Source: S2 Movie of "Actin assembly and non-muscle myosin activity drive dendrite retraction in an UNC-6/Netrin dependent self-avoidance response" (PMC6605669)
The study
The authors use genetics and live imaging in C. elegans to ask how the PVD sensory neuron, which makes ordered 1°, 2°, 3° and 4° dendrite branches, keeps neighbouring 3° branches from overlapping (self-avoidance), and what the receptor UNC-5 and the cytoskeleton do in it.

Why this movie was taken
It films 3° dendrites in a late L3 to early L4 larva whose PVD expresses MYR::UNC-5, the intracellular part of UNC-5 tethered to the membrane by a myristoylation sequence and designed to signal constitutively without the UNC-6/Netrin-binding part. A wild-type movie (S1 Movie) is the comparison. PVD is labelled with GFP and shown in a false-colour intensity scale (dark blue low, yellow-white high). Single panel; boxes mark 3° dendrite tips; the paper does not say why one box is white and the others green. Immobilised animal, spinning disk confocal, 100X objective, denoised; one image every 15 s for 12 min, clock at top right. Scale bar 10 µm.

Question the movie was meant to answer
How do the tips of 3° dendrites behave over time when PVD expresses MYR::UNC-5?

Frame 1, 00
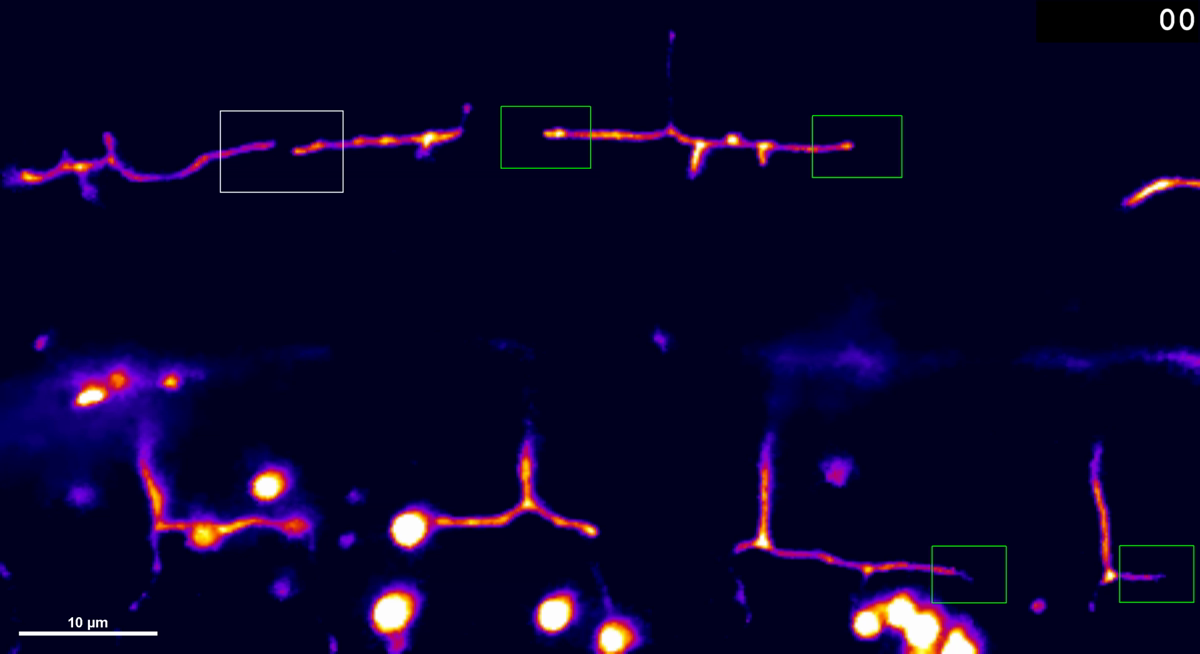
PVD is a mechanosensory neuron that spreads its dendrites beneath the worm's epidermis, and GFP in PVD outlines them here. The 1° dendrite is a faint, largely out-of-focus band along the body. On one side of it, 2° stems run out to T- or L-shaped junctions where 3° dendrites turn along the body axis; on the other side only the 3° row is in focus. In the wild-type menorah, 4° branches leave the 3° branch at right angles (PMC6370339). Thin processes that point away from the 1° dendrite, including a spur of about 1.7 µm on the leftmost upper branch and a beaded process of about 7 µm farther along the row, are therefore probably young 4° branches. The broader, blurred stubs that point toward the 1° dendrite sit where 2° stems must join, and may be stems dipping out of focus.

In wild type, 3° branches from neighbouring stems grow toward each other, touch and withdraw, leaving a gap that limits overlap of their receptive fields. Earlier work implicates UNC-6/Netrin and its receptors UNC-40 and UNC-5 in this response. In motor-neuron growth cones, MYR::UNC-5 inhibits protrusion without UNC-6 but still needs UNC-40 and endogenous UNC-5 (PMC4302909). So the test is whether PVD tips still extend, or stall or retract without contact.

At this moment neighbouring 3° branches are separate. The closest pair, in the white box, lies about 1.3 µm apart, while the next gap along that row is about 6 µm. Some boxed tips taper to dim, thin ends, but one frame cannot tell growth from withdrawal, nor whether the narrow gap follows an earlier contact. The large round bodies are probably autofluorescent granules outside PVD.

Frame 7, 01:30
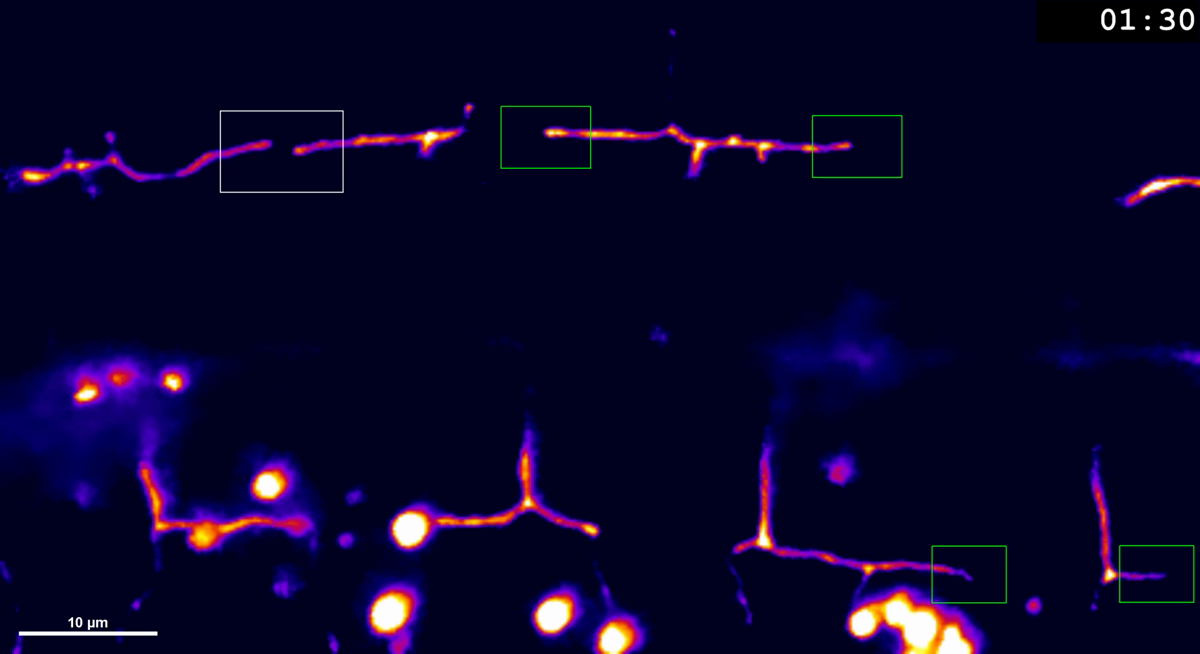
The 3° dendrites nearly hold their length: over 90 s no neighbouring pair makes contact and no boxed tip clearly extends. In the closest pair, the left-hand tip ends about 0.3 µm shorter and the gap widens slightly, from about 1.3 to 1.6 µm; in so thin a process this could be a small withdrawal or a slight focus change. The two tips on the lower row keep their slender, dim ends in nearly the same place.

At a stationary tip, actin assembly and membrane addition are probably balanced by disassembly and retrieval, or both are low. Tonic signalling from MYR::UNC-5 could restrain protrusion this way without a neighbour's touch, but an ordinary pause in growth would look the same over so short a time.

On the leftmost upper branch, the blurred stub facing the 1° dendrite loses about half its signal while the 1° dendrite and visible 2° stems also dim. It is therefore more likely a 2° stem sinking out of focus than a branch withdrawing. The 4°-like spur on the opposite side, at the bend, thins but keeps its length.

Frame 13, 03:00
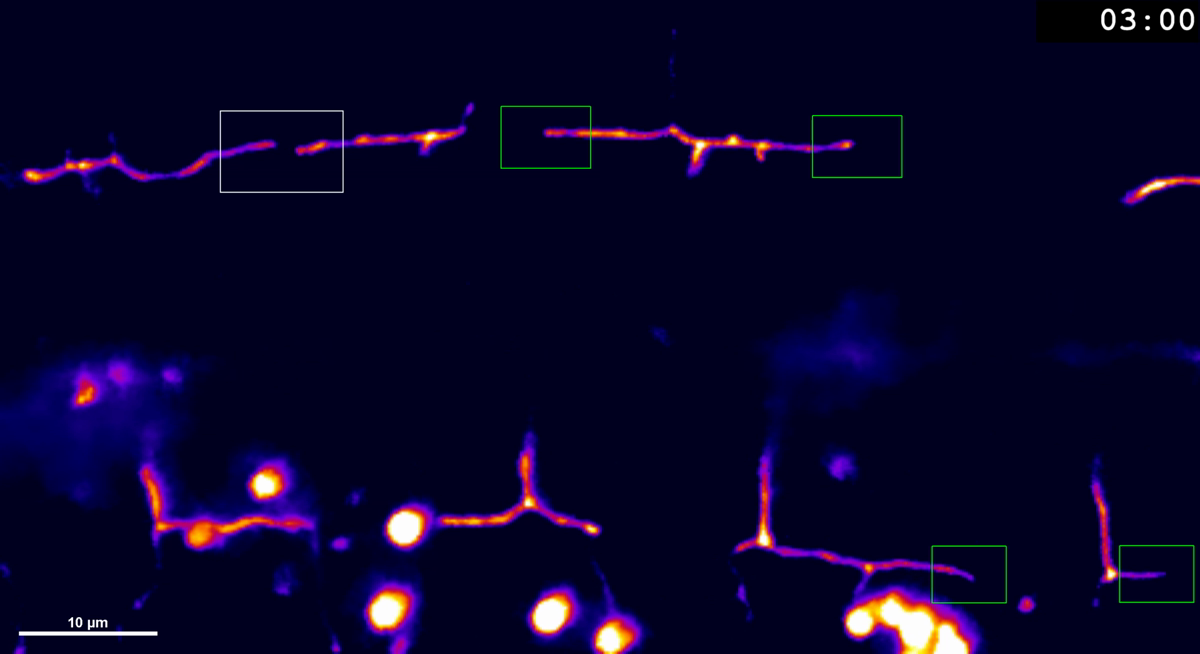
The closest 3° tips make small reversals without meeting: their gap widens to about 1.8 µm by 02:15, then closes to about 1.5 µm at 03:00 as the left-hand tip ends roughly 0.2–0.3 µm nearer its partner. So small a shift in a dim tip does not establish outgrowth. The other boxed tips have neither clearly grown nor withdrawn. The slender lower-row tips persist, so thin, faint ends need not mean active growth or withdrawal.

Longer absence of sustained growth makes a brief pause somewhat less likely and fits MYR::UNC-5 restraining protrusion without contact, probably by limiting actin assembly at the tip. It does not show continuous retraction. Branches that had already stopped growing would look the same, and GFP does not report actin.

Both kinds of spur on the leftmost upper branch dim further, and the 4°-like one at the bend is now very faint. Granules, the 2° stems and the long beaded process elsewhere on the row fade too, so focus drift or bleaching explains this as well as 4° withdrawal.

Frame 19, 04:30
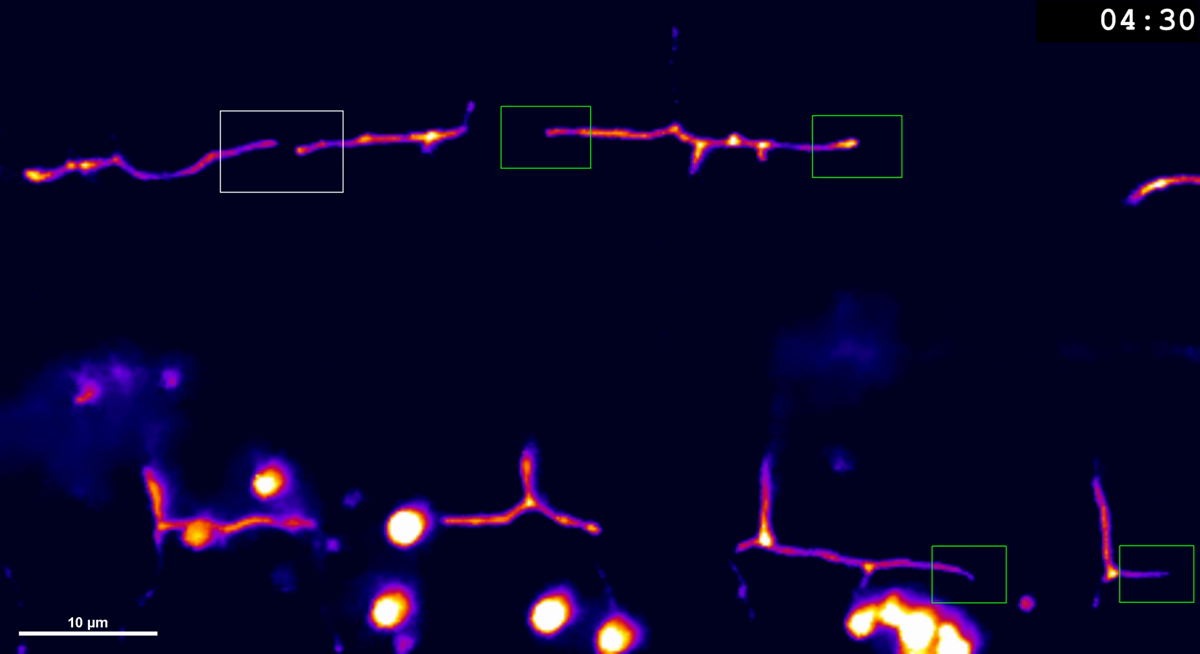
The closest 3° tips reach toward each other and fall back without touching. By 03:30 the left-hand end has advanced about 0.3 µm and the right-hand end slightly less, so the gap narrows from about 1.5 to 0.9–1 µm; by 04:30 it is about 1.3 µm again. Both ends brighten as they approach, so material may move into protruding tips, although a tilt of both tips into focus could contribute. The lapse to a wider gap shows no contact at this frame rate, so it is not the contact-triggered withdrawal of wild type; a touch by processes too thin to resolve cannot be excluded. If the movement is real, MYR::UNC-5 has not frozen the tips but the outgrowth is short and unsustained.

The upper-row tip beyond the several spurs also reaches about 0.3 µm farther while its end brightens by roughly half and the shaft behind it dims. Cytoplasm or membrane may have gathered there, but the end moving into focus would look the same. Bleaching alone would not brighten it. The slender lower-row tips stay in place.

The blurred stub on the leftmost upper branch is lost and the spur at its bend nearly so, while the thicker spurs elsewhere persist. Signal near the 1° dendrite also fades, so focus change remains likely.

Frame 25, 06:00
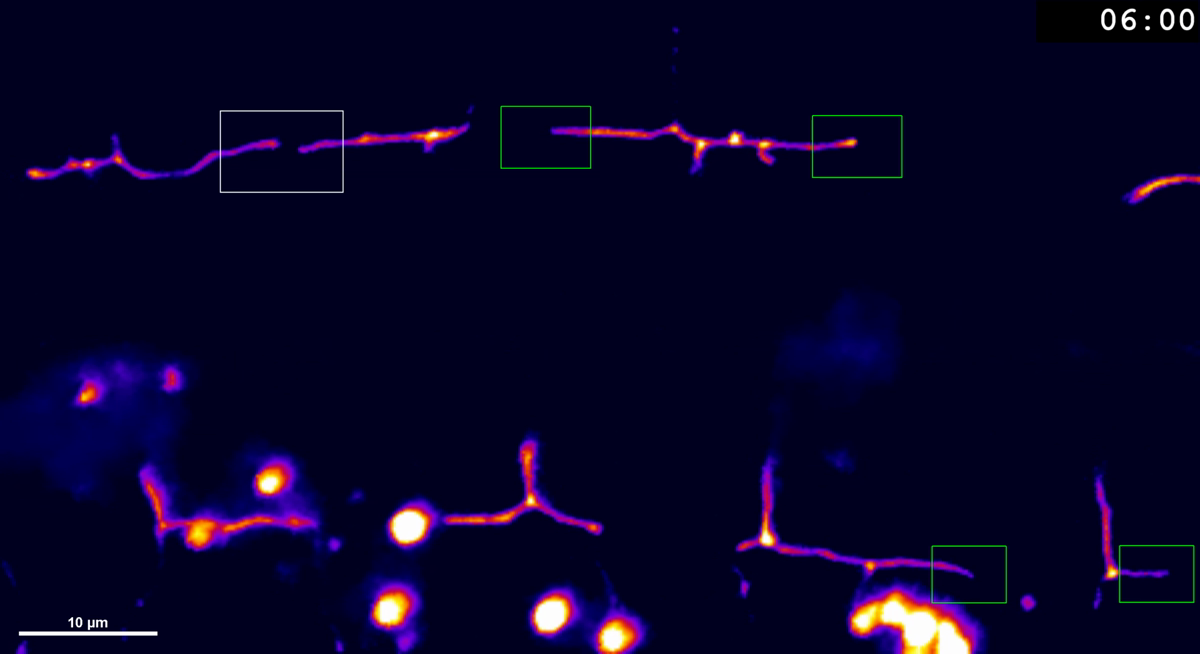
One 3° tip begins to withdraw, or to sink from view, while a side branch changes shape. The upper-row tip facing the 6 µm gap ends about 0.4 µm shorter by 06:00, most of it after 05:15 and with no neighbour near. Its end has also dimmed since 03:00, so a tilt out of focus may exaggerate the loss. Contact-free shortening is what ligand-independent UNC-5 signalling could produce.

On the same branch, the spur nearest the opposite end lengthens slightly and curls into a hook. It faces the 1° dendrite, so it is not a typical 4° branch; it may be a short ectopic protrusion, presumably remodelled by local actin assembly. Because the adjacent spur does not bend with it, focus alone is unlikely to explain the hook.

On the leftmost upper branch, a spur about 1–1.5 µm long reappears at the bend, where a similar spur stood at 00. It is probably the same 4° branch returning to focus rather than a new bud, which weakens the case for 4° withdrawal there.

The closest 3° pair keeps a gap of about 1.4–1.5 µm, and the lower-row tips hold their places. If the hook is truly growing, this neuron can still protrude, making general arrest a poorer explanation for the quiet tips.

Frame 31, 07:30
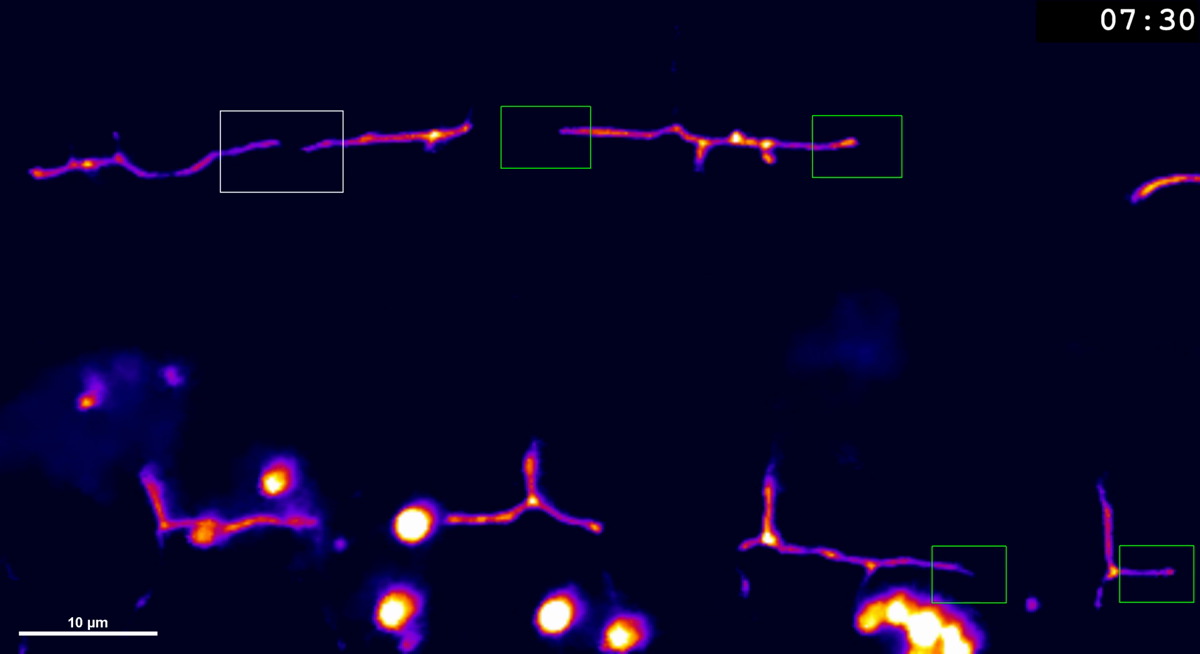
PVD's 3° tips move in opposite directions, by less than a micrometre and without contact. The upper-row tip facing the wider gap loses a further 0.5–0.6 µm against its own bend, a steady shortening over about two minutes. At the same time the rightmost lower-row tip extends about 0.4–0.5 µm and swells into a small bright knob around 06:45. In other PVD neurons, actin-based swellings accompany filopodial growth (PMC8290545); GFP cannot show whether this knob contains actin. Focus tilt could exaggerate both changes, but they show neither general arrest nor coordinated withdrawal.

The right-hand member of the closest pair also ends about 0.25 µm shorter, and its gap opens from about 1.5 to 1.7–1.8 µm. Both ends there are dimming, so this is weaker evidence of withdrawal.

The hooked spur straightens somewhat and ends in a brighter knob, as if its actin-supported tip were remodelling or tilting into focus. The spur at the leftmost upper branch's bend fades to a faint speck within 90 s, as it did before 04:30, which favours a process slipping in and out of focus.

Tonic UNC-5 signalling fits the contact-free shortening, but ordinary local fluctuations of tips that have finished net growth remain possible.

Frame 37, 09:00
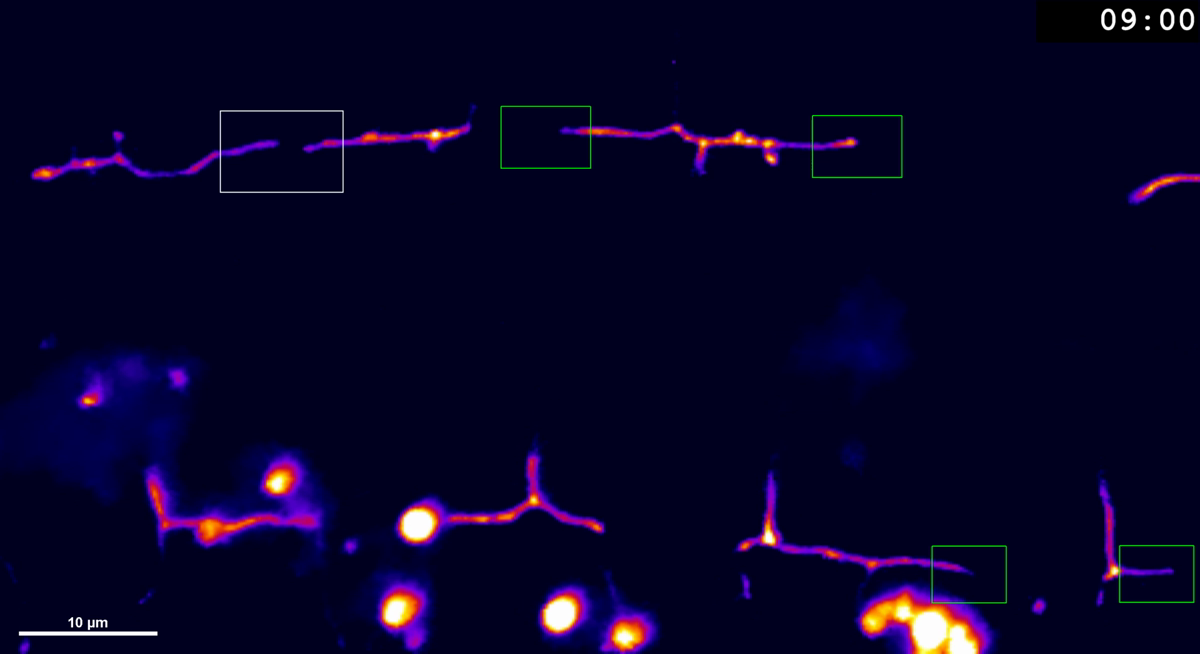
The shortening 3° tip comes to rest: the upper-row end facing the wider gap loses perhaps another 0.2 µm by 08:15 and then holds, so it retracted little more than a micrometre at most rather than progressively. No neighbours touch. The left-hand member of the closest pair ends about 0.2 µm shorter, and the gap reaches about 2 µm. The rightmost lower-row branch dims but keeps the length it gained, so it has probably slipped slightly out of focus rather than retracted.

The spur at the leftmost upper branch's bend brightens again at the same site, as expected of a persistent young 4° branch passing through focus, although repeated budding there is possible. A thin process at the end of the neighbouring 3° branch also returns. It was visible at 00 with about the same 1.7 µm length, so it is probably coming back into focus rather than growing.

Nine minutes without sustained 3° growth fits restraint by MYR::UNC-5, but equally branches that have already finished extending.

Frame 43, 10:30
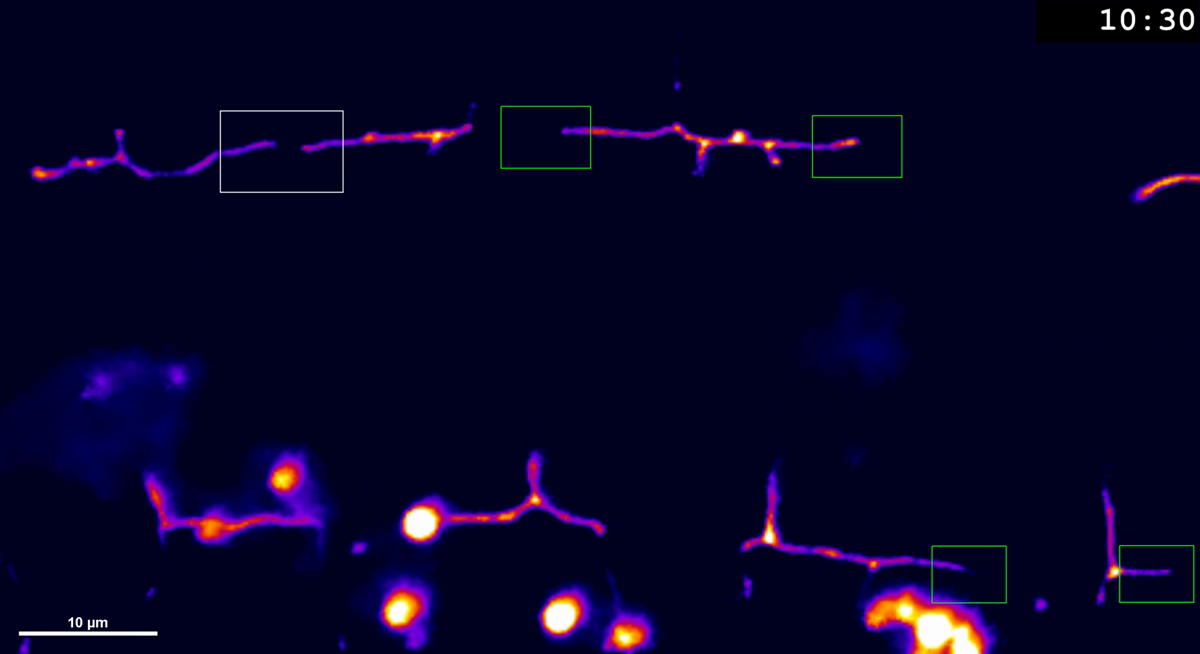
The closest 3° tips shift by small, opposite length changes and still do not meet. Measured against their own branches, the left-hand tip ends about 0.3–0.4 µm shorter while the right-hand tip recovers about 0.3 µm, so their gap stays near 2–2.2 µm. The left-hand end is dimming, so part of its loss may be focus. The rightmost lower-row tip ends about 0.3 µm shorter and gives up much of its earlier gain; the longer lower-row branch fades at its end without a clear loss of length. The upper-row tip facing the wider gap stays where it stopped.

The spur at the leftmost upper branch's bend now joins its shaft as a continuous process about 1.5–2 µm long, like the one at 00. This strengthens the case for a persistent, young 4° branch, with the missing stretch probably out of focus before. The process at the neighbouring branch's end gains no further length. Faint specks 2–5 µm beyond another bend lie along the beaded process seen at 00, and are probably pieces of that thin 4° branch crossing the focal plane.

Tips that advance and retreat by a few tenths of a micrometre show neither contact-triggered withdrawal nor progressive retraction; MYR::UNC-5 may be holding net protrusion low, but finished growth would look the same.

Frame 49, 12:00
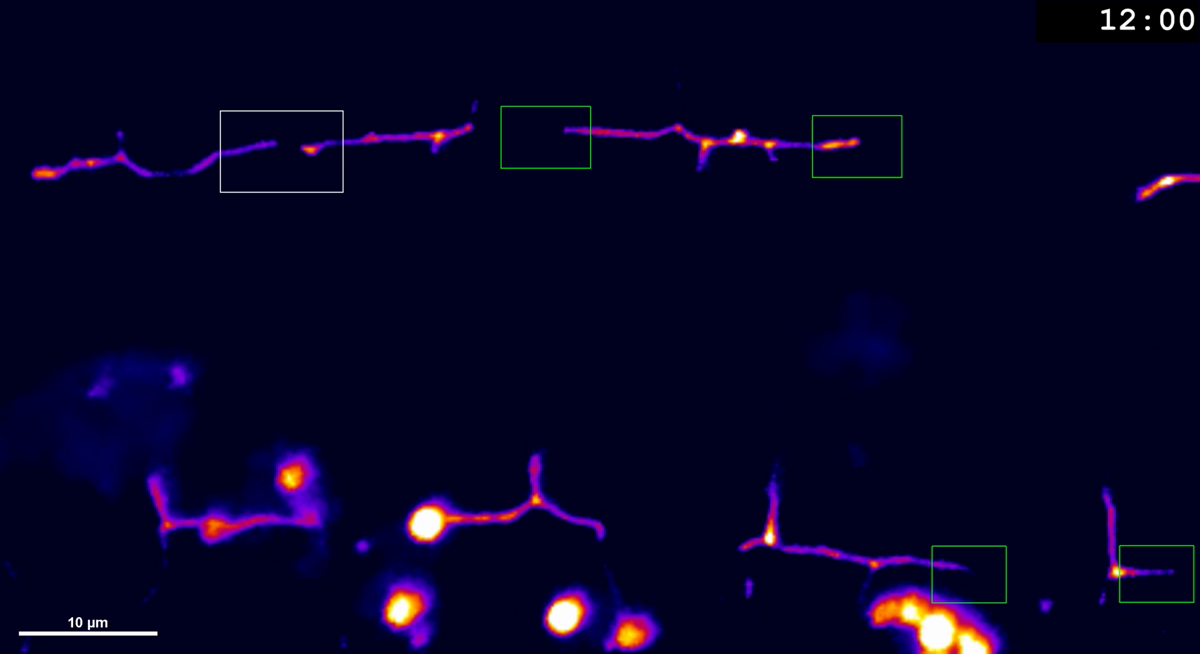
PVD's 3° tips finish the 12 min with no sustained growth and no neighbour contact, but not all end where they began. The upper tip facing the wide gap is about 1.1 µm shorter than at 00, and the left member of the closest pair about 0.5 µm shorter; both have dimmed, so focus may exaggerate the losses. The closest pair ends about 1.8 µm apart. Late in this interval its right-hand tip brightens into a small knob and reaches perhaps 0.1–0.2 µm farther. Membrane or cytoplasm may be gathering there, but the shaft behind it and the spurs dim, so a focus tilt is also likely.

The spur at the leftmost upper branch's bend thins again but remains at its site, fitting a persistent 4° branch at the edge of focus. The hooked spur also loses its knob, so that change need not be lasting growth. Several large granules shift by about 0.5 µm while the nearby T-junction barely moves, supporting their location outside PVD.

Contact-free shortening that stops, and small advances that do not last, are as expected if MYR::UNC-5 keeps net protrusion low. Finished outgrowth remains possible, because one animal at one stage cannot separate the two.

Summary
PVD spreads 3° dendrites along the body beneath the epidermis. In wild type, neighbours touch and withdraw; MYR::UNC-5 should supply part of that signal without UNC-6, presumably through the actin cytoskeleton. In motor-neuron growth cones it reduces filopodial protrusion without UNC-6 but still needs UNC-40 and endogenous UNC-5 (PMC4302909). Here the 3° dendrites make no visible contact and no sustained growth in 12 min.

Measured against each branch's own junction or bend, the tips are not frozen. The closest pair narrows from about 1.5 to 0.9–1 µm at 03:30 and reopens to about 1.3 µm within a minute; it then widens to 2–2.2 µm around 09:00–10:30 and ends near 1.8 µm. The upper tip facing the 6 µm gap shortens by about 1.1 µm, nearly all between 05:15 and 08:15, then stops. The rightmost lower tip extends about 0.4–0.5 µm with a small knob at 06:45 and later loses most of that gain. The left member of the closest pair ends about 0.5 µm shorter. The upper tip in the right-hand box gains about 0.3 µm by 04:30 and returns. The longer lower-row branch mainly fades at its end. Shortening ends also dim, so focus tilt may exaggerate their loss. A side spur facing the 1° dendrite curls into a hook by 06:00.

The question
When PVD expresses MYR::UNC-5, the 3° tips make small excursions, mostly under half a micrometre, with no lasting advance and no contact; one shortens by about a micrometre without a neighbour. In the wild-type movie, filmed for only 4 min, one 3° tip grows about 2 µm in 2 min until it appears to meet its neighbour, and another advances to within about 1 µm of its neighbour and then withdraws until they are about 3.5 µm apart. These tips are therefore clearly less mobile than those wild-type examples, which supports the idea that MYR::UNC-5 limits outgrowth. The movie answers the question about behaviour, but it cannot prove the cause: each condition is one animal, exact stage and imaging focus differ, and branches that have finished growing would look similar. No contact was resolved, so the contact response itself was not tested.

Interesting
1. The closest pair approaches to 0.9–1 µm and backs off without visible contact. Tips may withdraw spontaneously under tonic UNC-5 signalling, or touch through processes too thin to see. Confidence is moderate for the approach and low for its cause. Faster z-stacks with a membrane marker and an actin or myosin reporter would test this.

2. Tips of one neuron behave differently: one shortens and stops, one extends and falls back, one end brightens by half at 04:30 with little lengthening. Local actomyosin or adhesion may set each tip's response to a shared signal. In other PVD neurons, actin-based swellings precede filopodial growth (PMC8290545); the knobs here lead to little growth. Confidence is low, since focus could brighten an end. A second, cytosolic marker in z-stacks would separate these.

3. Thin 4°-like processes fade and return at the same sites: the bend spur is clear at 00, nearly lost at 04:30 and clear again at 10:30, and the long beaded process breaks into specks that come and go. They are probably persistent 4° branches crossing the focal plane, while blurred stubs toward the 1° dendrite, which fade with the 2° stems, are probably 2° stems. Confidence is moderate. Z-stacks with and without MYR::UNC-5 would show whether 4° branches are truly stable.

